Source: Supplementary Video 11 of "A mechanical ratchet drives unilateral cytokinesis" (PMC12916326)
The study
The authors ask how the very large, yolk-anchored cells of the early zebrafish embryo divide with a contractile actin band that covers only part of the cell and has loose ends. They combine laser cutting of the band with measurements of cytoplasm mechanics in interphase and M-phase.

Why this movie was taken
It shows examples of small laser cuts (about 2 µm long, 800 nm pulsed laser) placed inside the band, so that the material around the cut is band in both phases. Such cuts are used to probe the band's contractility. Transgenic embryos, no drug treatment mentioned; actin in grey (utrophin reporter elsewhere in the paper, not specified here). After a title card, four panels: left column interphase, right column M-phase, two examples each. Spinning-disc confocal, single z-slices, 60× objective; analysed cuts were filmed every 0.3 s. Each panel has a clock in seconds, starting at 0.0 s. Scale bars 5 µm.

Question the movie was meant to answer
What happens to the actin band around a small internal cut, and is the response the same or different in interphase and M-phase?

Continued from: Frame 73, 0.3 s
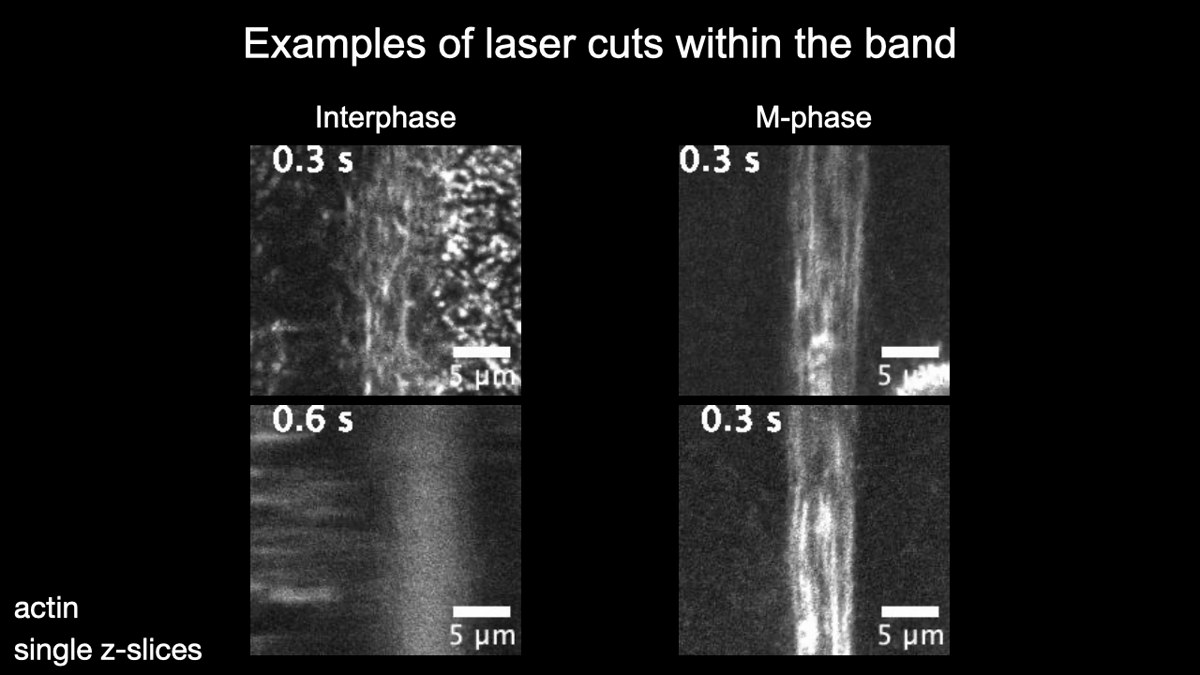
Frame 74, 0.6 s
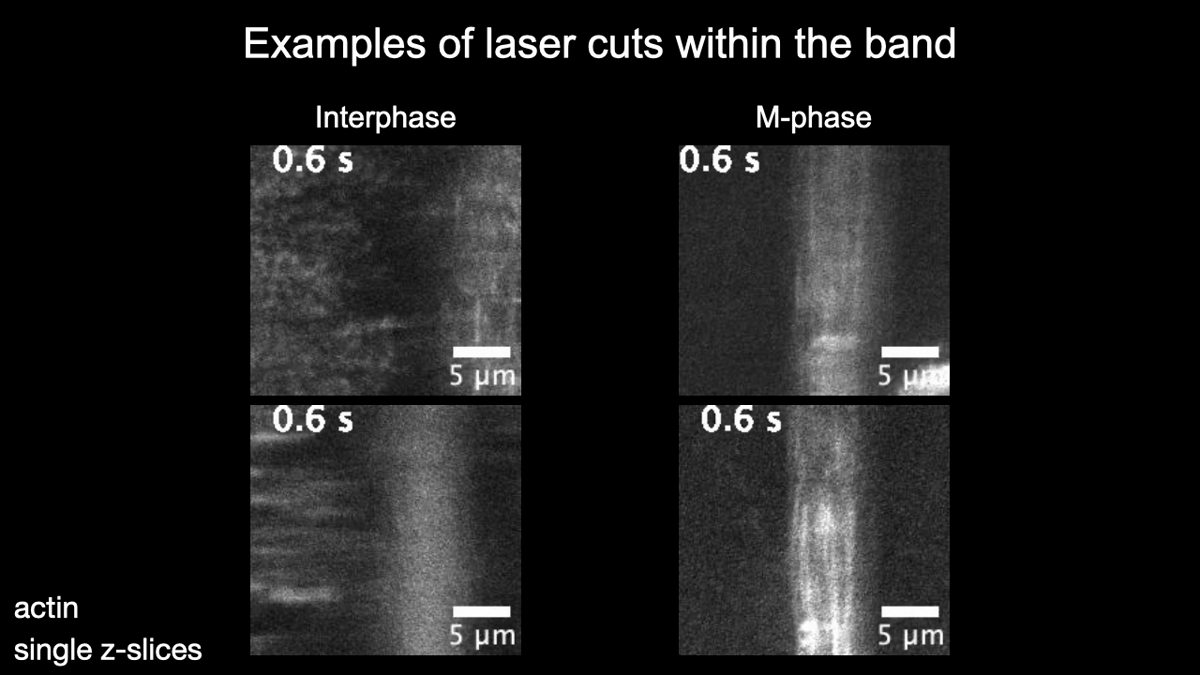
The bands still show no opening. All four examples have now passed through the same sideways disturbance, and none shows bundle ends separating lengthwise. In the first interphase example, a bright bundle in the band and a filamentous patch in the surrounding cortex both move about 9 µm across the band axis in 0.3 s. A band recoiling from a 2 µm cut would move along its length and fade with distance, so this is the image being displaced during exposure, probably as the cutting laser engages. The M-phase bands show a milder version, with bundles blurred or doubled and the bright spot in the first drawn out crosswise. The size of the shift therefore says nothing about tension or stiffness in either phase.

The displaced view does amend an earlier note: the sparse flank of the first interphase band carries dense, fainter actin texture farther out, so the puncta imbalance is partly local to the band's edge.

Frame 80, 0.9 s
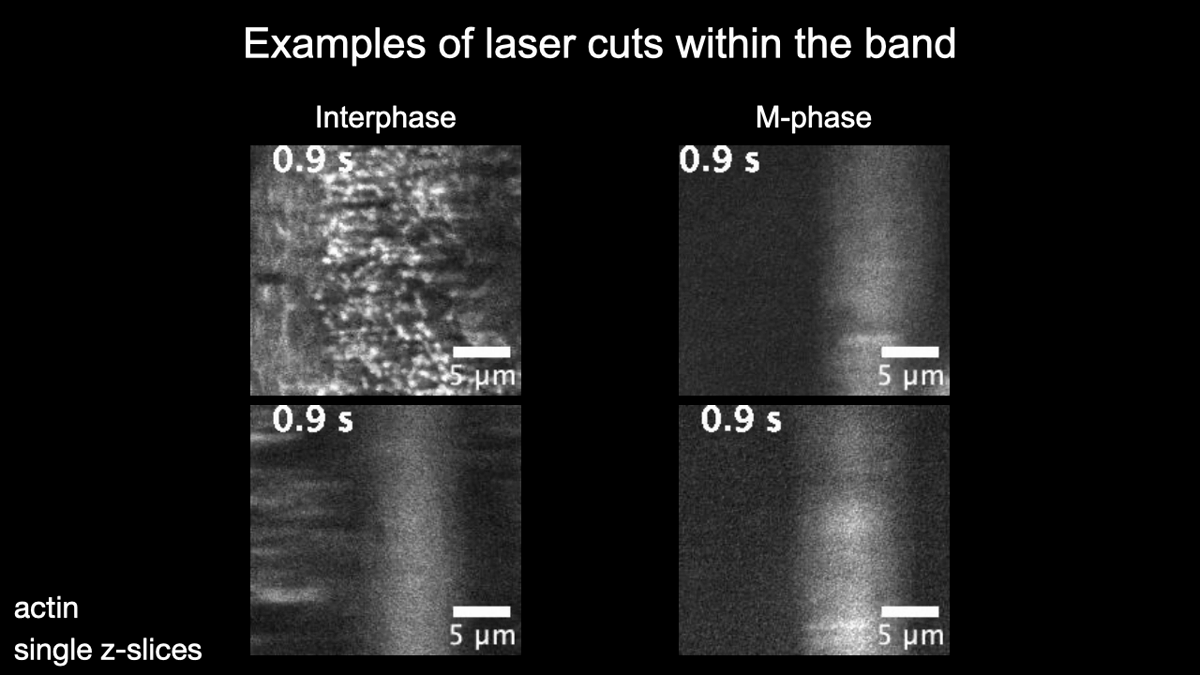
The first interphase band now shows the first candidate opening. A dark slit about 2 µm long lies across the bundles, with actin continuing around it, as expected if severed filaments part while intact neighbours carry the load. A cut is the likeliest reading, but local bleaching or a natural gap could look similar, and only widening along the band would show recoil.

The band and its neighbouring cortex have swung back by well over 10 µm, opposite to their earlier shift. Such a reversal fits whole-image displacement and not contraction. The view also shows dense actin puncta filling a strip roughly 12 µm wide directly beside the band, then fading outward, so this flank differs locally from the sparse one, although tilt through the focal plane may contribute.

The other three bands are smeared crosswise, which hides their bundles. Their broader outlines are therefore not evidence of relaxation, and the two phases cannot yet be compared.

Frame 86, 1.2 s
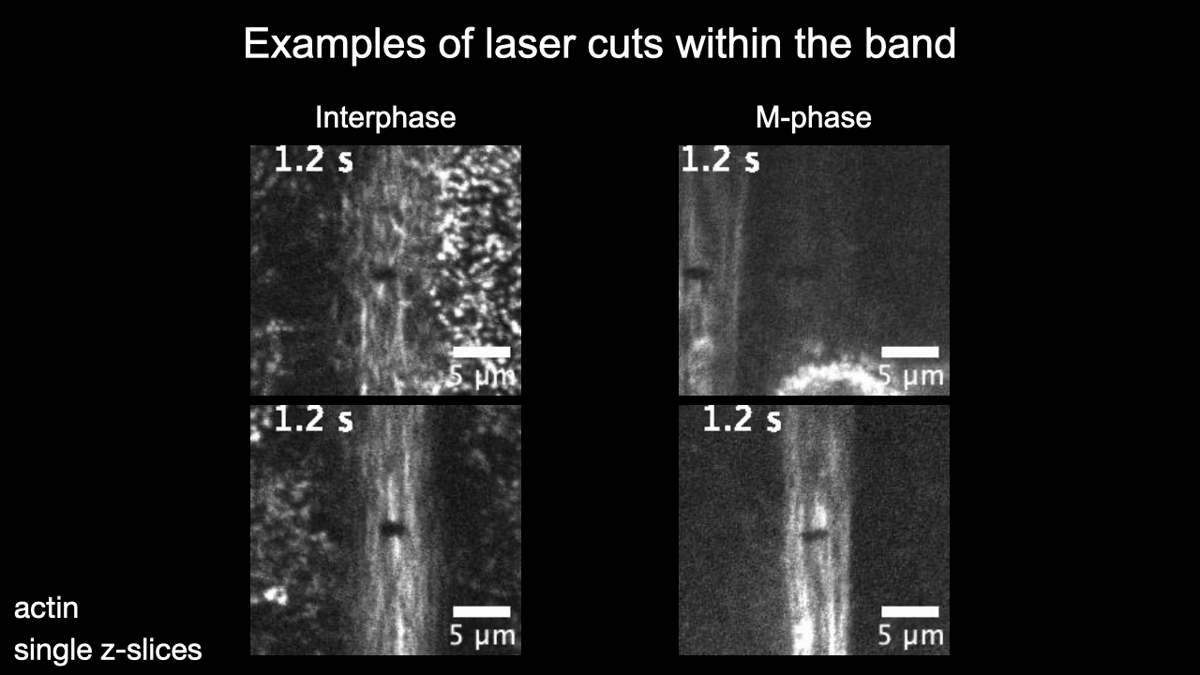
The laser has now severed actin bundles inside all four bands, leaving a dark, sharp-edged slit about 2 µm wide across the bundles in both phases. Some of the cut bundles can be identified. In the first interphase band the bent bundle is interrupted, with the bright cluster left as one stump. In the second interphase band the brightest lengthwise bundle is split into two aligned stumps. In the second M-phase band the slit lies at the end of the bright, densely bundled stretch. The first interphase slit seen at 0.9 s has travelled with the filaments as the image swung back, which places it in the band, though bleaching is not excluded.

Along the band the slits measure about 1.4 µm in both interphase examples and the first M-phase one, and about 1.0 µm in the second M-phase one. This shows no consistent phase difference, and since part of each gap is the ablated zone itself, further widening is the better sign of recoil.

Bundles beside the slits remain continuous and probably share the load. The returned bundle detail confirms that the bands had not relaxed. The first M-phase band is still displaced, revealing a curved, actin-rich edge in its surround, probably a cortical fold or protrusion cluster.

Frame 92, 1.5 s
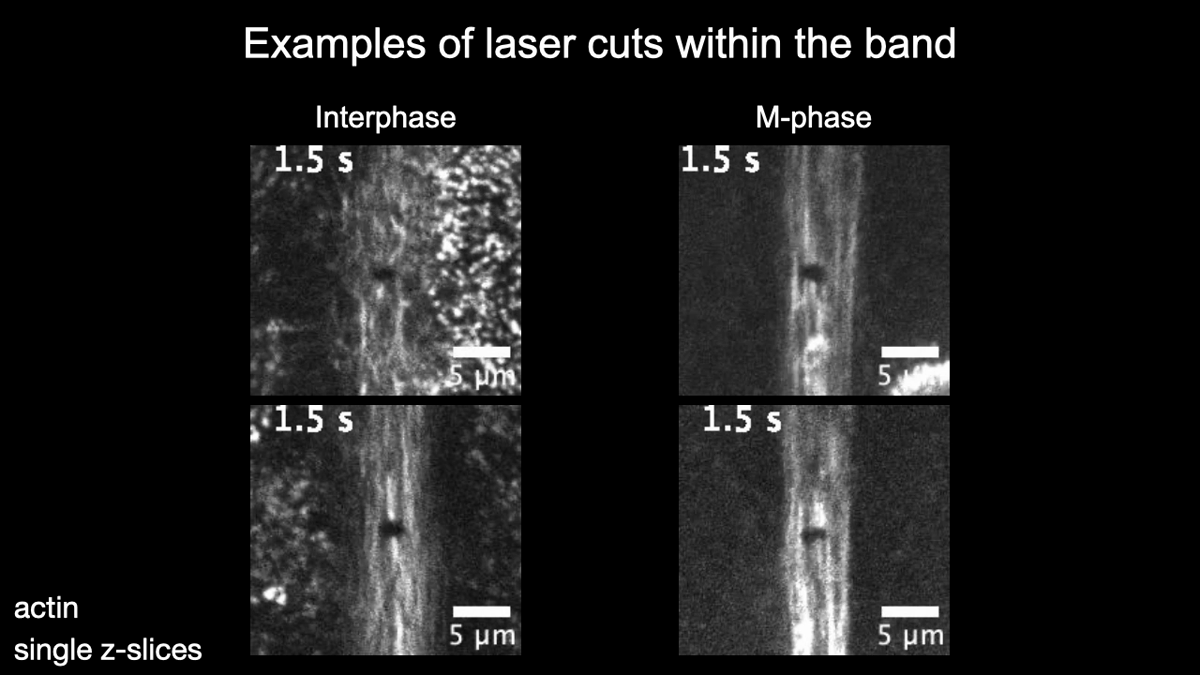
The severed ends are beginning to part in both phases, with intact bundles on either side still spanning the gap. By 1.5 s all four slits are about 2 µm across the band and roughly 1.3 to 1.5 µm along it, 0.1 to 0.3 µm longer than at 1.2 s, although the gain in the first M-phase band is less certain because its image was displaced then. No clear phase difference has emerged, consistent with similar contractility if local drag is also similar.

The first M-phase band is back in place, and its bright actin spot, about 6 µm from the slit, lies about 0.3 µm farther from the cut than in the intact band, while an uncut bundle level with the slit has hardly shifted lengthwise. Recoil during the obscured interval therefore probably reached several micrometres along the band. Crosslinks would pass the loss of tension on in this way, while intact neighbours limit how far the ends can go.

Neither that spot nor the second M-phase band's dim stretch was the cut: both lie apart from the slits. The curved actin edge is the patch noted beside the first M-phase band at the start.

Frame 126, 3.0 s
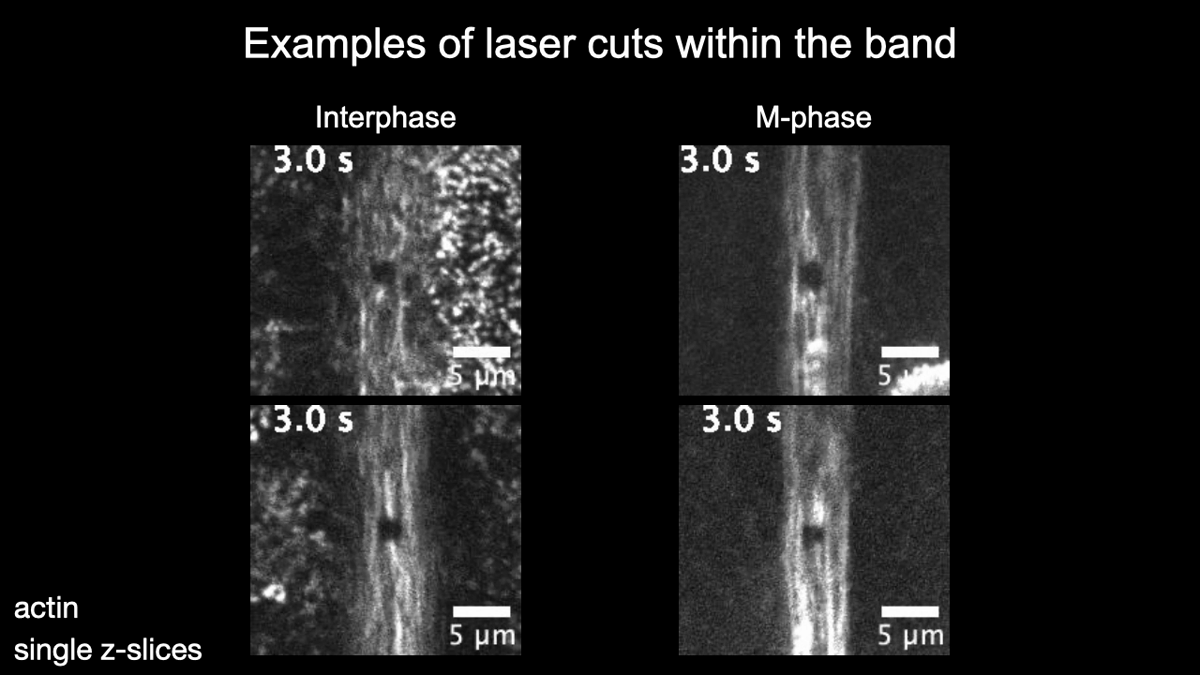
The cut bands are recoiling along their length in both phases. Between 1.5 and 3.0 s each narrow slit opens into a squarer gap, its lengthwise size rising from about 1.3 to 1.5 µm to about 2.0 to 2.6 µm while its width across the band stays near 2 µm. In another movie of this study, a cut through the cortex alone leaves a dark line that fades in place without widening, so the ablation mark by itself does not explain this growth; severed actin parting under lengthwise tension does. Filament loss from the cut ends could add to it.

The opening runs at roughly 0.3 to 0.7 µm per second. Material beyond the cut follows it: the bright cluster beside the first interphase gap and the first M-phase band's spot, 6 µm off, each move about 0.2 µm farther away. In the first M-phase band the severed bundle on the other side turns wavy and beaded near its free end, as expected of actin that has lost its tension.

Both M-phase gaps open slightly faster than the interphase pair, but the exact moment of each cut is hidden and the sizes lie close together. The examples still suggest broadly similar contractility, provided local drag is similar.

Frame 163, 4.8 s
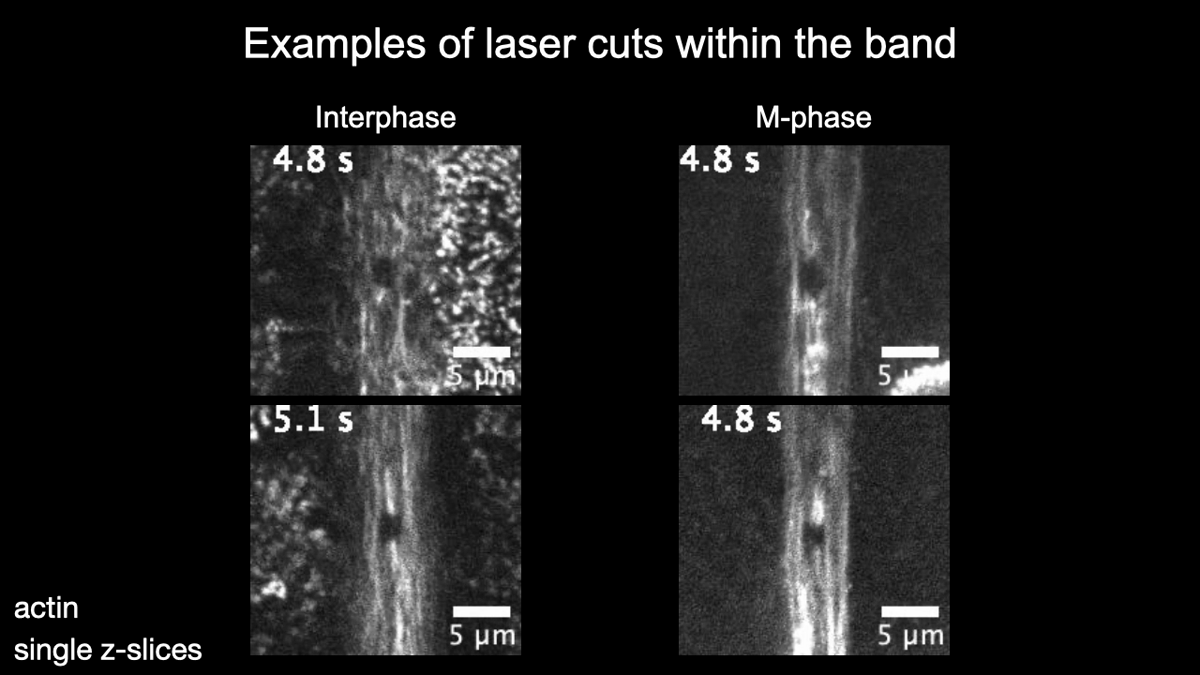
The cut bands keep opening along their length, but more slowly, as expected when the released tension is taken up by uncut bundles and crosslinks. In stress fibres, severed ends retract on a time scale set by drag relative to elasticity, with myosin crosslinking adding friction (PMC4559901). Between 3.0 and 4.8 s (5.1 s for the second interphase example) three gaps gain about 0.3 to 0.5 µm, reaching roughly 2.3 to 2.7 µm, while the first M-phase gap gains about 0.8 µm to reach 3.4 µm and becomes more oval. Widths across the band change little.

The first M-phase band's bright spot moves about another 0.3 µm from the cut, and the frayed ends facing it bunch into a slightly brighter cap, probably filaments crowding together as the freed network shortens. The opposite severed bundle stays crumpled. In the first interphase band the bright cluster now holds still, while material on the other side of the gap keeps drawing away. Faint actin begins to appear within that gap although its neighbours stay sharp, so early refilling is possible, but no strong repair rim forms.

Both phases still give local openings of similar kind. The first M-phase gap is larger, but its partner resembles the interphase pair, so no consistent phase difference appears.

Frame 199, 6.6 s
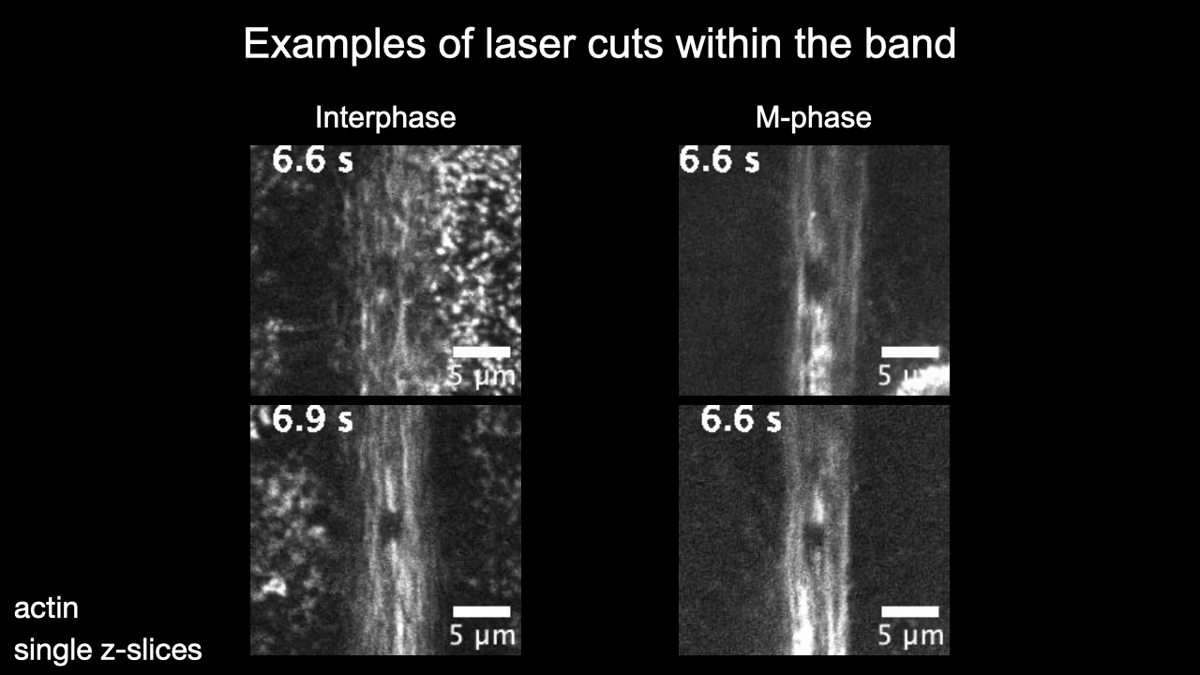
The cut bands are still opening, but slowly, which suggests that the remaining pull on the severed ends is nearly balanced by uncut bundles, crosslinks and attached cytoplasm. Between 4.8 and 6.6 s both interphase gaps gain about 0.3 µm, reaching roughly 2.6 and 3.0 µm. The first M-phase gap reaches about 3.7 to 3.9 µm and its bright spot moves another 0.2 µm from the cut, so the freed network is still shortening over several micrometres. The dark core of the second M-phase gap stays near 2 µm. Such slowing fits a viscoelastic network settling, although loss of tension near the cut could look similar.

The first interphase gap is filling with faint actin, its interior rising to about half the level of the flanking band while the puncta and bundles around it stay sharp. Filament entry or assembly is therefore likelier than a focus change. The second interphase and first M-phase gaps remain dark, so refilling is not general, and the second M-phase band dims as a whole.

The larger M-phase opening still has no match in its partner, so these examples suggest similar contractility across phases without measuring it.

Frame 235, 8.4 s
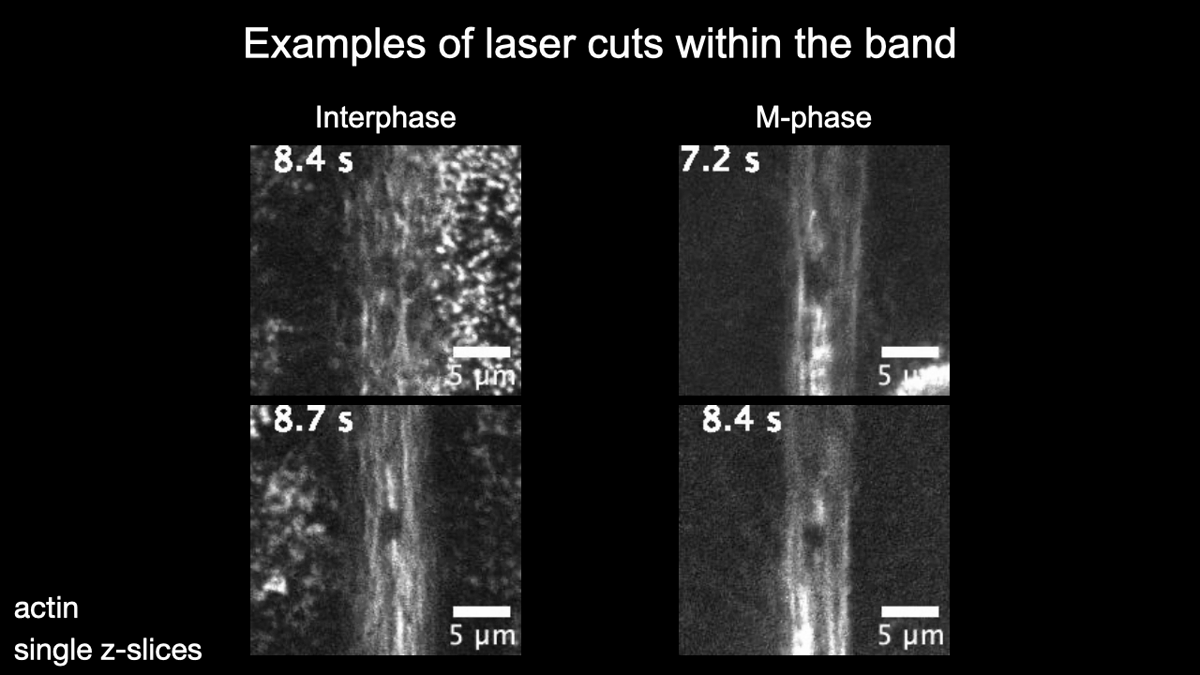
The cut bands approach a plateau in the three examples that are still advancing. Between 6.6 and 8.4 s (8.7 s for the second interphase example) the two interphase gaps lengthen by at most about 0.3 µm and the second M-phase gap does not lengthen, while bundles beside them keep their course. The severed ends barely part further and do not close, as expected if uncut, crosslinked bundles now carry the load. On this seconds timescale, actin assembly and myosin pulling have not rejoined any cut bundle.

The first interphase gap keeps filling, its interior now approaching the level of the flanking band. The bright stump beside it and the cortical puncta remain as sharp as before, which favours actin returning to the gap over a focus change. The second M-phase gap loses contrast for a different reason: its core stays as dark while the band around it dims, most strongly on the side of the original dim stretch, so bleaching or a tilt out of the optical plane is likelier there than refilling.

The first M-phase example stops at 7.2 s, so its stillness afterwards is no evidence of mechanical balance. Its larger opening still has no match in its partner, leaving the two phases broadly similar.

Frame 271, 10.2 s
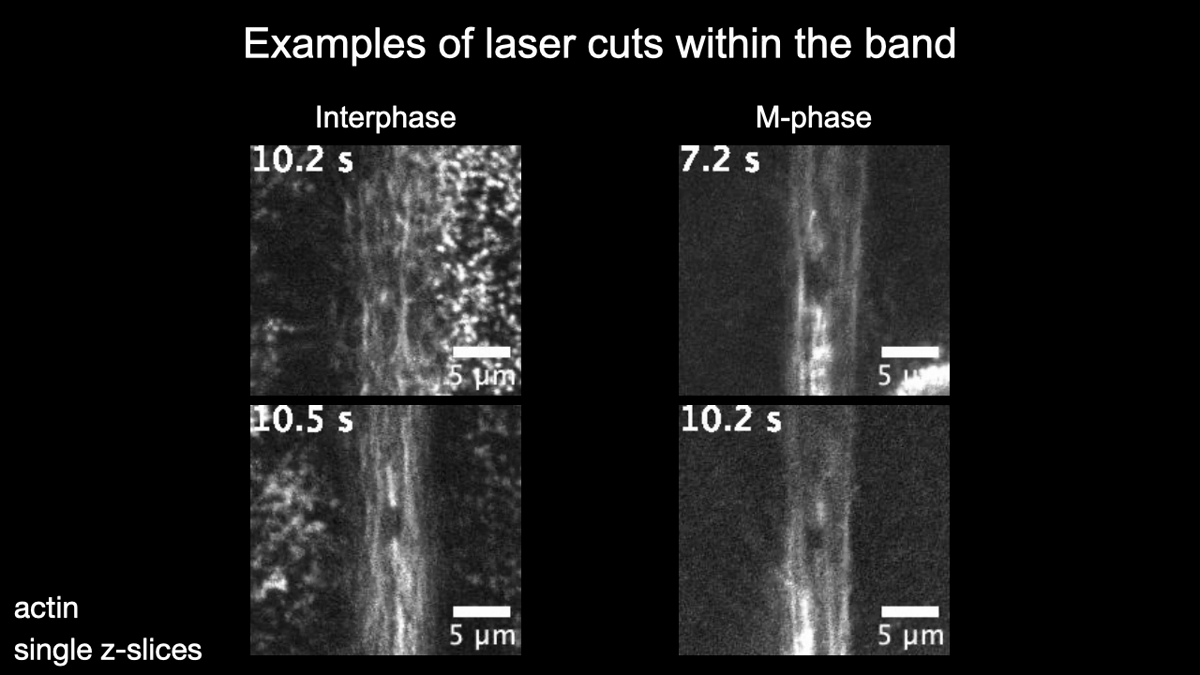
Actin refills the first interphase gap, while the other cuts stay open. Between 8.4 and 10.2 s (8.7 to 10.5 s for the second interphase example) the interior of the first interphase gap reaches about the level of its flanks, and a lengthwise strand beside it becomes more continuous as the severed end of the bent bundle lines up with it. Yet the bright stump on the far side remains separate, so actin has returned without rejoining the cut bundle. Assembly in place, or filaments drawn in from the sides, could do this, and no bright rim marks an active repair zone.

The second interphase gap brightens only slightly, and its two stumps stay apart at nearly 3 µm, so it is not closing along the band. The second M-phase gap keeps its dark core while the band around it continues to dim, so its lost contrast does not report refilling.

In that band a short actin strand now angles outward from the margin, about 4 to 5 µm from the cut. It may be a bundle peeling off the band or a small surface fold, and nothing in the movie ties it to the cut.

Tension released by the cuts is probably still carried by intact bundles. Refilling in one interphase band but not the other gives no phase difference, and the first M-phase example, held at 7.2 s, cannot contribute.

